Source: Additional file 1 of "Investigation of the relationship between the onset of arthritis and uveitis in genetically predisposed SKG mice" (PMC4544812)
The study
SKG mice (BALB/c background) carry a ZAP-70 point mutation (W163C) that lets self-reactive T cells survive. The authors inject fungal glucans (zymosan or curdlan) to trigger arthritis and examine joints, eyelids and eyes to ask how arthritis relates to inflammation inside the eye.

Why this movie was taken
It is the untreated comparison, from a naive SKG mouse given no zymosan; a companion movie shows a zymosan-injected one. It is intravital videomicroscopy of the iris vessels and surrounding tissue in an isoflurane-anaesthetised mouse, a single greyscale view from a monochrome camera. Rhodamine 6G, injected intraperitoneally, is taken up by all leukocytes. Whether labelled cells appear bright or dark in this file is not stated. Methods give 10 s per video (here 299 frames). No clock, label or scale bar is visible in the first and last frames; the scale and the animal's sex and age are not given.

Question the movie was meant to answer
What, if anything, do leukocytes do in and around the iris vessels of an untreated SKG mouse?

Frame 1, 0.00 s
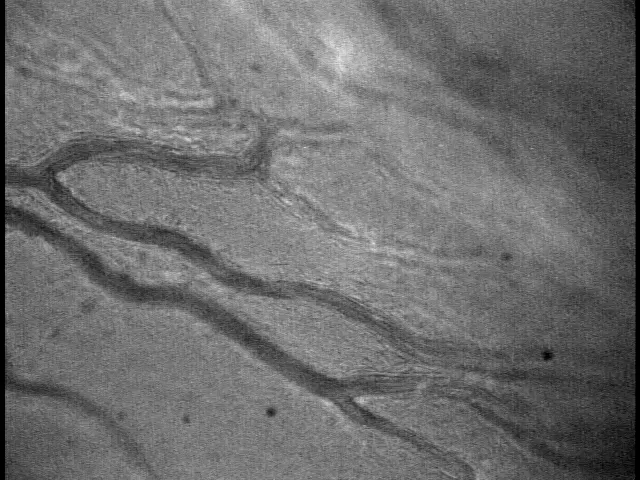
The iris microcirculation of an untreated SKG mouse is in view: branching vessels supply and drain a thin stroma, and the BALB/c background's lack of pigment leaves them exposed to the microscope. Iris endothelium normally forms tight junctions that help make up the blood-aqueous barrier, and at rest most leukocytes pass with the blood. In inflamed venules elsewhere, selectins make leukocytes roll, integrins arrest them, and some then cross into the tissue. The mutant ZAP-70 leaves this animal with self-reactive T cells but no fungal trigger, so the movie asks whether that predisposition alone engages the vessel wall.

The larger vessels look continuous and blood-filled, with fine lanes parallel to their walls that carry on through the branch points. This suggests laminar streams of blood cells, although one frame cannot prove flow, its direction, or which vessels are venules. No row of distinct round cells lines the endothelium, so there is no obvious leukocyte adhesion, though faint or fast cells would be missed. A few compact spots lie in the tissue away from the large vessels. They could be resident or emigrated leukocytes, or specks in the optics, since the polarity of the rhodamine 6G signal is unstated; their movement relative to the tissue may help decide.

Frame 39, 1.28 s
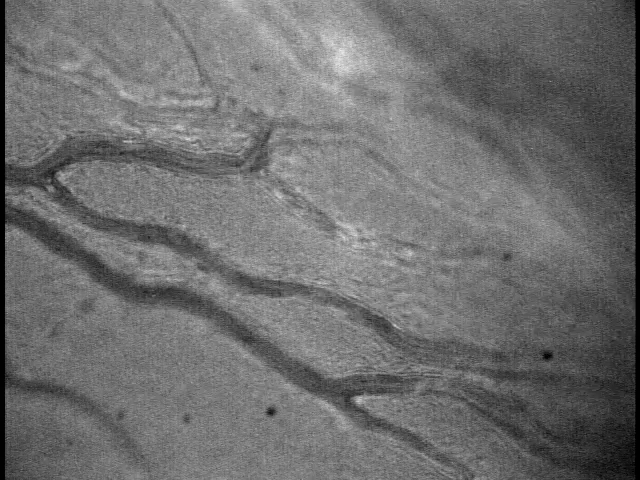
Blood runs outward from the trunks through every large iris vessel in view, and the labelled cells that stand out travel with it. Paler and darker stretches of the blood column advance along the upper, middle and lower vessels and down the upper junction's descending branch, always away from the trunks. They cover roughly 25 vessel widths a second in the lower vessel and somewhat less in the others. Blood dividing from trunk into branches is what arterioles carry.

A bright body at the lower vessel's edge advances with this stream from about 0.2 s, reaches the fork by 0.54 s and runs on into the lower branch by 0.64 s. Another moves the same way, more slowly, along the middle vessel. Both are probably rhodamine-labelled leukocytes carried freely: rolling cells lag behind the blood, and neither body stays at one site. Leukocytes elsewhere mostly adhere in venules (PMC5438556), so their absence from these walls says little about inflammation. A spot at the middle vessel's wall at 1.28 s needs following.

Labelled cells now seem bright, so the fixed dark spots are less likely to be leukocytes than I suggested.

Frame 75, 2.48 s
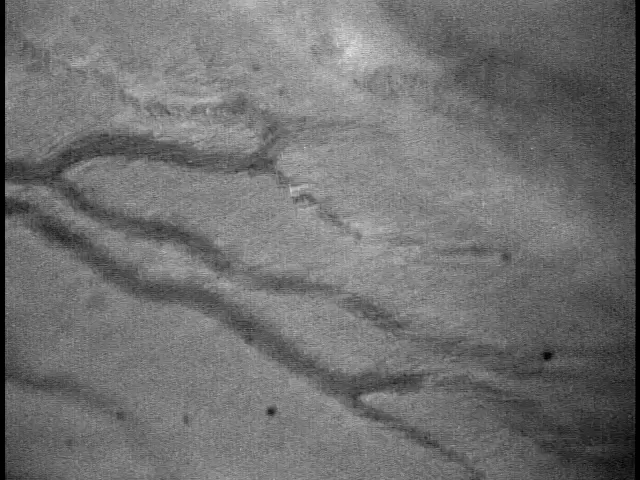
Labelled cells keep passing through freely flowing vessels, and none is seen to hold the endothelium. The spot at the middle vessel's wall at 1.28 s slides on along the vessel until about 1.6 s, and another repeats its path from 2.15 to 2.45 s, so these are two passing cells and not one arrested cell. A brighter body runs along the upper vessel's edge from 1.44 s, rounds the bend at the junction and leaves toward the twigs above it by 1.81 s. It moves at about two-thirds of the speed of the blood beside it, as expected near a wall, and never pauses. Other bodies move down the descending branch, away from that junction.

The iris itself shifts slightly by 1.88 s and partly returns, perhaps with breathing or an eye movement. The dark spots do not move with it, so they belong to the optics and not to the iris. That leaves no convincing emigrated cells in the stroma so far.

The vessels' patchy look at 2.48 s is image blur, not evidence of narrowing or stalled flow.

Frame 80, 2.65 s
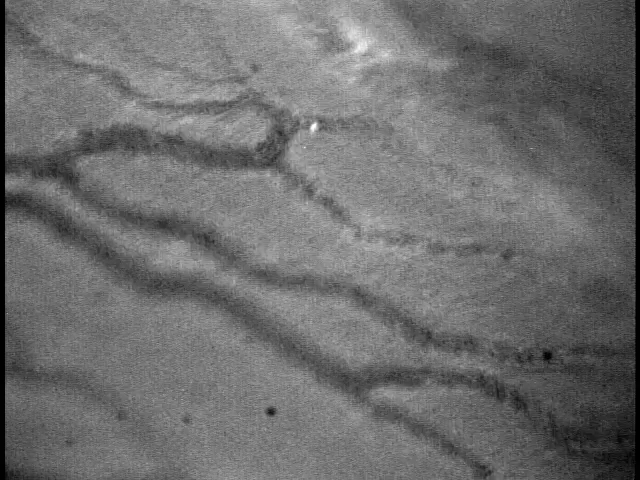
The iris makes a brief excursion and returns, while its vessels stay open and blood-filled. The whole network slides together, peaking near 2.55-2.58 s, which fits tissue displacement, perhaps from a breath, rather than vessels constricting or dilating. Vessels toward the upper edge sharpen and then fade as the curved iris passes through focus, so their appearance does not mean new perfusion. The dark spots again stay put, which supports their being in the optics.

By 2.62 s a compact bright body, probably one labelled leukocyte, appears beside the small branch leaving the upper junction. At 2.65 s, allowing for the iris's return, it lies farther from the junction by about half the larger vessel's width. That suggests a cell carried into the branch rather than held on its endothelium. With only two positions, and little displacement against the optics, a glint remains possible, and rolling and free flow cannot be told apart. No accumulation or emigration is visible.

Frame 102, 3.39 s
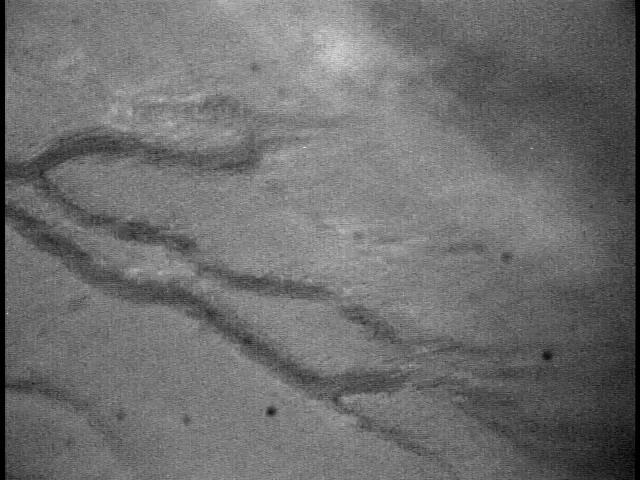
Labelled leukocytes are travelling outward through the iris's small branches at the pace of the blood around them. The body beside the right-hand twig of the upper junction keeps moving away from the junction until it fades near 2.92 s; this longer course favours a carried cell over a glint.

A second bright body stands out in the descending branch from 2.68 s and steps away from the junction to about 3.3 s, even as the iris drifts the opposite way. It covers about three large-vessel widths in half a second, which matches the blood column in that branch, so slow flow in a narrow vessel explains its pace better than rolling. Another body follows the middle vessel from about 3.12 s, roughly one and a half times faster and only slightly behind the blood there.

A fainter body moves along a fine line just above the middle vessel from 2.72 to 3.15 s. It probably lies in a small channel beside the vessel and is not attached to its wall. Focus and motion blur at 3.39 s explain the vessels' apparent breaks.

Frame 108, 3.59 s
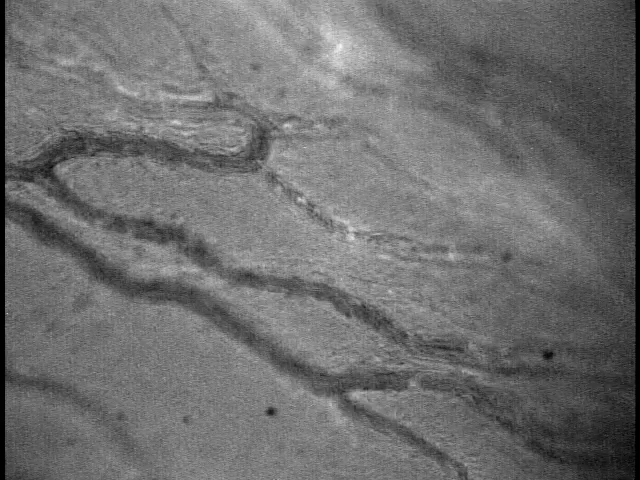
A labelled leukocyte is being carried along the descending branch of the upper junction while the iris moves beneath the microscope. A compact bright body appears there by 3.46 s, where the cell followed until about 3.3 s would have reached at its earlier pace, so it is probably the same cell re-emerging from the blur. Measured against the junction, it lies progressively farther away through 3.59 s, gaining roughly one to two large-vessel widths. It still keeps about the pace of the blood in that branch, which argues against arrest or rolling. A spot in the right-hand twig moves outward by about half a large-vessel width between 3.49 and 3.52 s, but is seen too briefly to classify.

The vessels that seemed broken at 3.39 s are continuous by 3.46 s, so blood had not stopped. The whole network shifts and returns about 0.9 s after the last excursion, a spacing compatible with breathing under anaesthesia. I see no lasting change in calibre, and no leukocytes accumulating along the endothelium or in the stroma.

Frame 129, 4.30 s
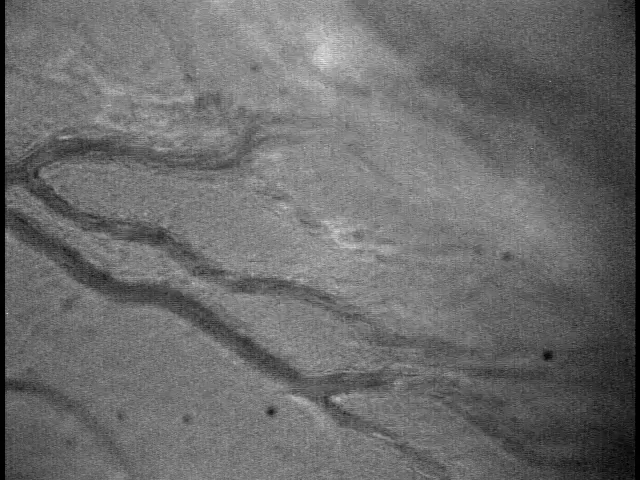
Blood keeps filling the iris vessels, and their laminar lanes run unbroken through the upper and middle vessels until the tissue moves again at 4.30 s. That displacement comes roughly 0.9 s after the last, strengthening the case for breathing; the upper vessels fade from defocus, not loss of blood.

The fleck beside the middle vessel's bend at 3.83 s moves on along the fine line just above that vessel until about 4.06 s, so it is probably a passing cell. Others step down the descending branch at 3.62-3.69 s and 3.96-4.09 s. A bright patch at that branch's bend persists to 4.30 s, shifting with the iris. It could be a leukocyte held or slowed there, but its irregular shape and broadening with defocus also fit refractile tissue. One intravital study required more than 30 s at one site for adhesion (PMC2246221), longer than this movie.

A bright notch just past the lower fork also stays fixed to the tissue, so it is not a cell. The body that passed there at 0.64 s was moving and separate from it.

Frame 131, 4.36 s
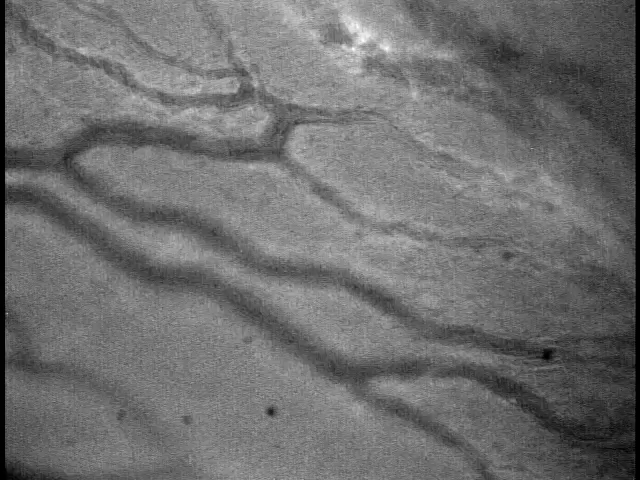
The iris is still being carried through its excursion, and the blood-filled vessel network travels with it intact. All the branches shift together by one to two large-vessel widths in under 0.1 s, too fast and too uniform for vessel constriction or dilation; a breath remains the likelier driver. As the curved tissue changes depth, the upper junction and its fine twigs come into focus, showing continuous, filled channels where they had looked absent. The larger vessels' softer, slightly broader outlines are defocus rather than dilation.

The bright patch at the descending branch's bend is not evident once the shift is allowed for, although that branch is now better resolved. This favours a focus-dependent tissue reflection over the held leukocyte I considered, though two moments cannot exclude a cell that left. No labelled cell can be followed through the movement, and none lines the endothelium or gathers in the stroma, but slight blur could hide a faint one.

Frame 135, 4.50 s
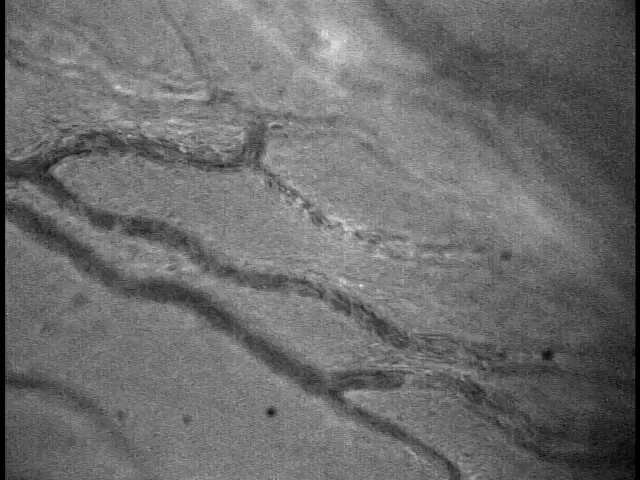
The iris now completes its excursion. It lingers near its peak until about 4.43 s, then recoils by roughly one large-vessel width within 0.07 s. All the forks move back together, so the tissue is being displaced, probably by the breath, and the vessels themselves are not contracting. The upper twigs fade and the lower vessel's edges sharpen as the curved iris changes depth, so neither loss of perfusion nor narrowing is implied.

Bright flecks reappear along the descending branch, including near its bend, as this focus returns. Similar flecks appear at the same moment in the stroma and along other vessels. This strengthens the case for refractile tissue over a held leukocyte or a train of cells, and the middle vessel's apparent gaps are likewise not stalled blood.

In the right-hand branch of the lower fork, a compact bright body appears at 4.40 s and lies slightly farther along at 4.43 s. It may be a slowed leukocyte, but it is lost in the recoil, so it could equally be a glint. I see no leukocyte accumulation.

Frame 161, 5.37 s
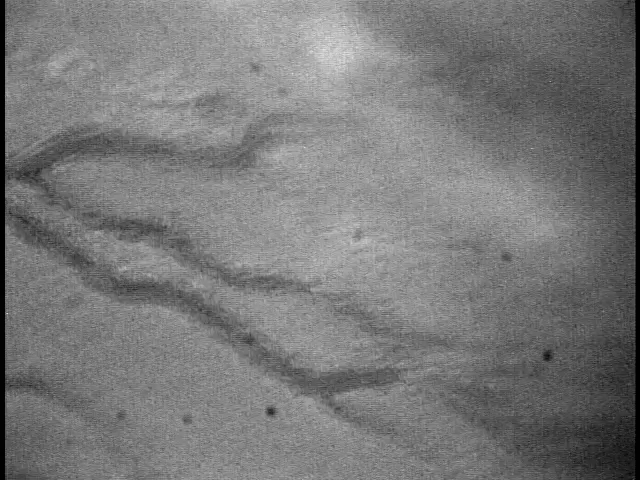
Blood flows through the rested iris between excursions, and a labelled leukocyte shows directly that the lower fork is fed from trunk to branch. A bright body enters the lower branch at the fork by 4.90 s, stretches and speeds along it through 5.07 s, and passes out of view soon after. It covers about three large-vessel widths between 4.93 and 5.07 s, far too fast for rolling, and it moves away from the fixed bright notch, so the two are distinct.

Another bright body slides along the upper vessel from about 4.56 s, rounds the junction's bend at 4.63 s and leaves toward the twigs above it by 4.73 s. In the middle vessel, a pale break at 5.07 s fills by 5.23 s, probably a cell or plasma gap passing in the stream.

Flecks beside the middle vessel and the descending branch's bright patch stay with the tissue, so adherent cells remain possible, but refractile stroma fits too. At 5.37 s the iris moves and blurs about 1 s after the last excursion, consistent with breathing rather than lost perfusion.

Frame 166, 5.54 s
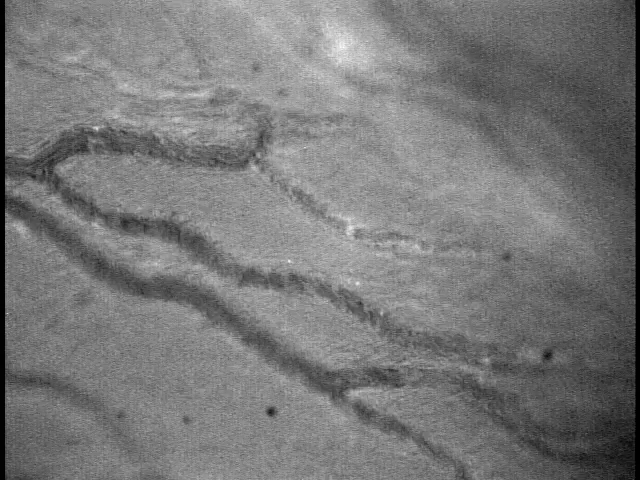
Breathing probably displaces the iris again, about a second after the last excursion, and its vessels stay filled throughout. The network reaches its peak by 5.44 s and largely recoils by 5.54 s. Near the peak, fine twigs come into focus and join the upper vessel at its junction, then fade as the curved tissue moves away, so their perfusion need not have changed.

On recoil, blood in the upper vessel resolves into separate lanes that follow the bend. Unmixed streams like these are typical of venules collecting tributaries elsewhere. Here, though, blood before the excursion ran outward along this vessel and divided at the junction, so it is a feeding vessel and the lanes do not make it a venule. They more likely come from layered red cells or from refraction at the wall.

A bright body beside that junction at 5.44-5.47 s, and one near the far end of the middle vessel from 5.47 s, largely keep their places in the tissue. Either could be an adherent leukocyte, but refractile stroma fits equally, and neither shows rolling or crossing of the wall.

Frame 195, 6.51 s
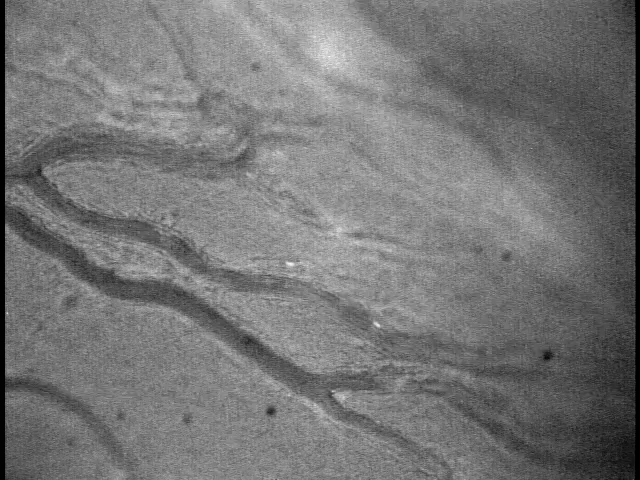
The iris is delivering a single labelled leukocyte through a fine channel that crosses the middle vessel. A bright body lies in the stroma between the lower and middle vessels from about 5.57 s and reaches the middle vessel's lower edge by 5.87 s. It fades across that vessel, emerges above it, and runs on just outside the upper wall through 6.51 s, covering one large-vessel width about every 0.15 s. Pale and dark specks follow the same line in single file, so this is a perfused channel of about capillary size that seems to leave the lower vessel. Leukocytes crawling through tissue elsewhere take minutes to cover such distances, so this is passage, not emigration.

A second bright body runs along the middle vessel's edge from 6.21 to 6.51 s, only a little slower than the blood. A third, along the upper vessel's outer edge from 5.54 s, slows to about a third of the blood's speed between 5.74 and 6.07 s, then appears to speed up again. That could be brief contact with the endothelium, but slow plasma at the wall or a fine neighbouring channel fits as well, and it never stops. No leukocytes accumulate.

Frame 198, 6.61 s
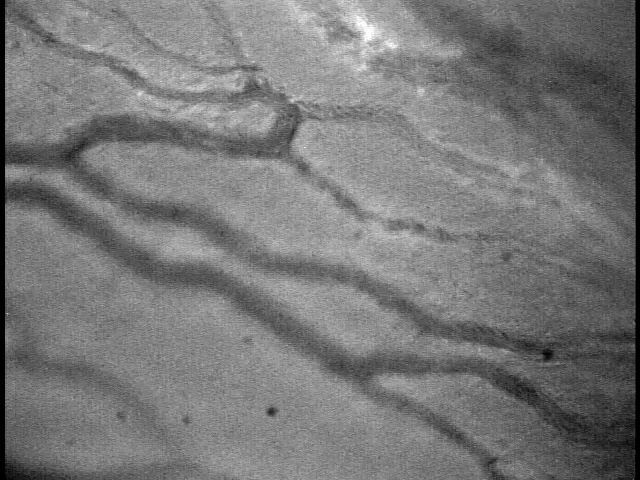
Breathing probably pulls the iris through another excursion, about 1.1 s after the last began; the slightly longer interval still fits breathing under isoflurane. The tissue leaves focus first, at 6.54 s, slides by about one and a half large-vessel widths by 6.58 s, then nearly stops. Blood still fills every branch at 6.61 s, so the middle vessel's faint stretches at 6.54 s were not stalled flow.

The upper junction now resolves with its twigs and the descending branch, which look granular and broken. This could be red cells in columns separated by plasma, but patchy focus could do the same. The bright patch at the descending branch's bend and the notch at the lower fork both vanish as focus changes, further favouring refractile tissue over held leukocytes.

The leukocyte tracked above the middle vessel leaves at most a faint streak at 6.54 s and is then lost. The body moving along that vessel's edge is also lost by 6.54 s; both disappear into blur, so neither course can be followed further here.

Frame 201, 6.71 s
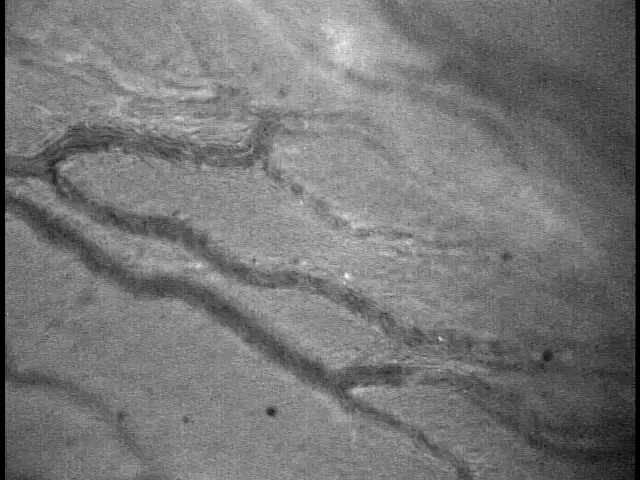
The iris recoils from its excursion with its vessels still filled. The network settles back by about one large-vessel width, mostly after 6.64 s, and the fine twigs fade as the upper vessel's lanes return. The same sequence followed the previous excursion, so probable breathing and depth, not changing blood supply, best explain when those lanes are visible.

A short bright streak at the upper junction appears at 6.64 s, moves with the recoiling tissue at 6.68 s, then is lost as focus changes. Something bright was also near this junction at 5.44-5.47 s, so a briefly held leukocyte remains possible, but recurrent refractile tissue fits as well.

At 6.71 s a compact body lies just outside the middle vessel's upper wall and another along its farther course. The first lies about where the leukocyte tracked until 6.51 s would have reached in its fine channel at its earlier speed, so it is probably the same cell, still travelling. The pale break past the lower fork stays nearly fixed to the branch, favouring patchy focus over a travelling plasma gap. No leukocytes accumulate.

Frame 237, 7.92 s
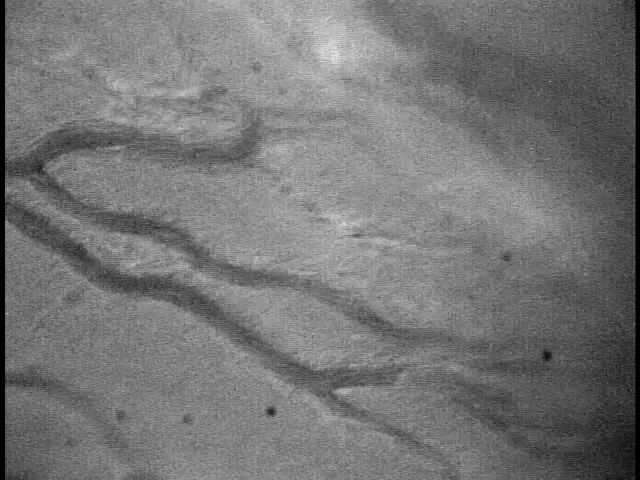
Blood keeps flowing through the iris in its longest pause since the excursions began, and no leukocyte settles on the endothelium. The two compact bodies near the middle vessel at 6.71 s move on, the one in the fine channel until about 6.88 s, so both were passing cells.

A small feature on the middle vessel's upper shoulder stays with the tissue from 6.91 to 7.72 s. A dark speck lies there at 6.71 s, and this apparent reversal with focus suggests a refractile structure rather than a held, labelled cell. The patch at the descending branch's bend also persists.

The upper and middle vessels show fine parallel lanes, while the lower one stays more uniform. Streaks in the blood column run away from the trunks in all three, and down the descending branch, so the lanes do not mark a draining venule; depth or the layering of red cells could differ instead.

By 7.92 s the tissue shifts and blurs again, roughly 1.4 s after the last excursion; slowing breaths under isoflurane could explain this. The lost lanes reflect blur, not stalled flow.

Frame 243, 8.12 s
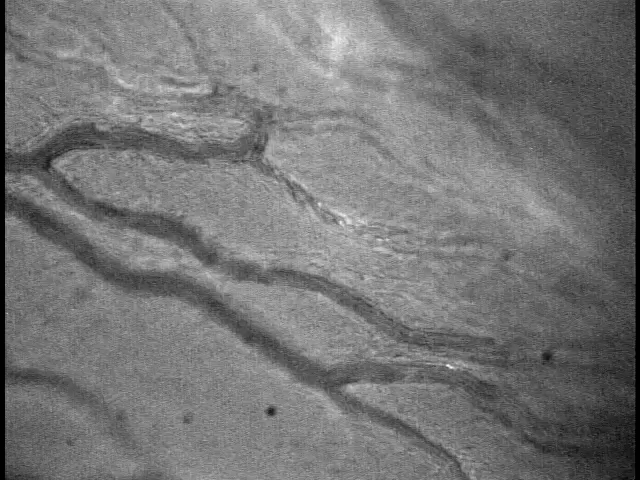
Breathing probably pulls the iris through another excursion, about 1.4 s after the last, in line with slowing breaths under isoflurane. The network is displaced by roughly one and a half large-vessel widths at 7.99 s, barely moves at first, then recoils faster after 8.05 s. Near the peak, several fine twigs can be traced into the upper junction as continuous, blood-filled channels, so their faintness at rest reflects depth rather than closure.

During recoil, the upper vessel's contents look obliquely striated before resolving into parallel lanes at 8.12 s. Moving blood cells blurred by tissue motion could produce this. Similar streaks also lie in the stroma outside that vessel, so the lanes may be partly refraction and say little about what kind of vessel it is.

A bright fleck on the upper vessel's shoulder at 8.09 s is lost by 8.12 s, when another stands at the edge of the lower fork's right-hand branch. Either could be a leukocyte or a glint; neither shows rolling or arrest.

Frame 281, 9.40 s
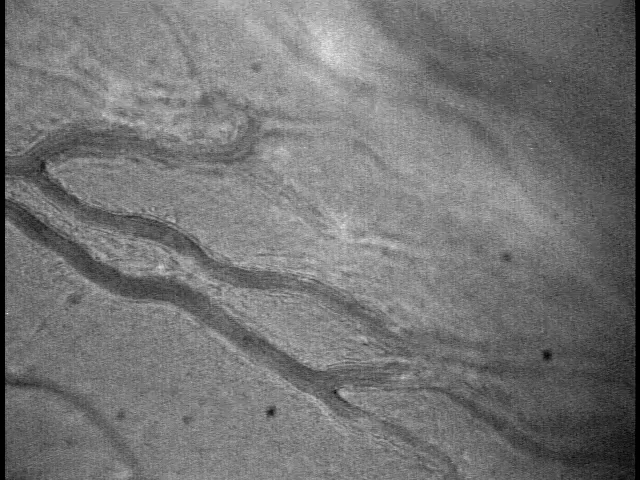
Blood keeps streaming outward through the rested iris, and passing cells or plasma explain the brief features. In the middle vessel, the pale gap seen at 8.32 s travels away from the trunk along the vessel and has moved on by 8.56 s; more pale stretches run the same way around 9.2 s and are gone by 9.40 s. Because they travel with the column, they are probably plasma-rich gaps between packed red cells, and not a local loss of focus.

The fleck on the lower fork's right-hand branch is gone by 8.32 s. A bright body moves down the descending branch around 8.3-8.46 s, and another follows the middle vessel from 8.36 to 8.66 s at roughly two-thirds to three-quarters of the speed of the blood. Neither pauses, so both are probably labelled leukocytes in transit, the second perhaps near the wall.

The upper vessel and descending branch fade gradually as focus drifts, without clear narrowing. No further excursion is evident about 1.4 s after the last, consistent with slow breathing. No leukocytes accumulate along the endothelium or in the stroma.

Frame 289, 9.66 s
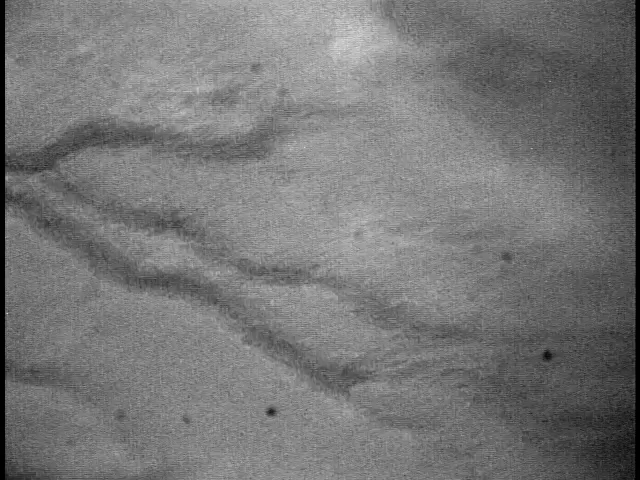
Blood in the lower large vessel again shows its direction plainly, running from the trunk toward the fork. A paler stretch of the blood column, probably richer in plasma, fills the vessel's width midway down at 9.40 s. The boundary with the denser blood behind it advances through 9.43 and 9.50 s, nearing the fork by 9.53 s. That is roughly five vessel widths in 0.13 s, while the iris is nearly still. Uneven red-cell packing best explains this, as a local focus change would not travel down the vessel.

Flow into the fork supports an arteriole-like feeder and agrees with the outward flow in the other large vessels. Leukocyte adhesion would be less expected here than in a venule.

At 9.66 s the whole network shifts and blurs abruptly, about 1.7 s after the last excursion began, which fits breaths that are still slowing. The vessels stay blood-filled, and up to the blur no leukocyte is seen rolling, arresting or gathering in the stroma.

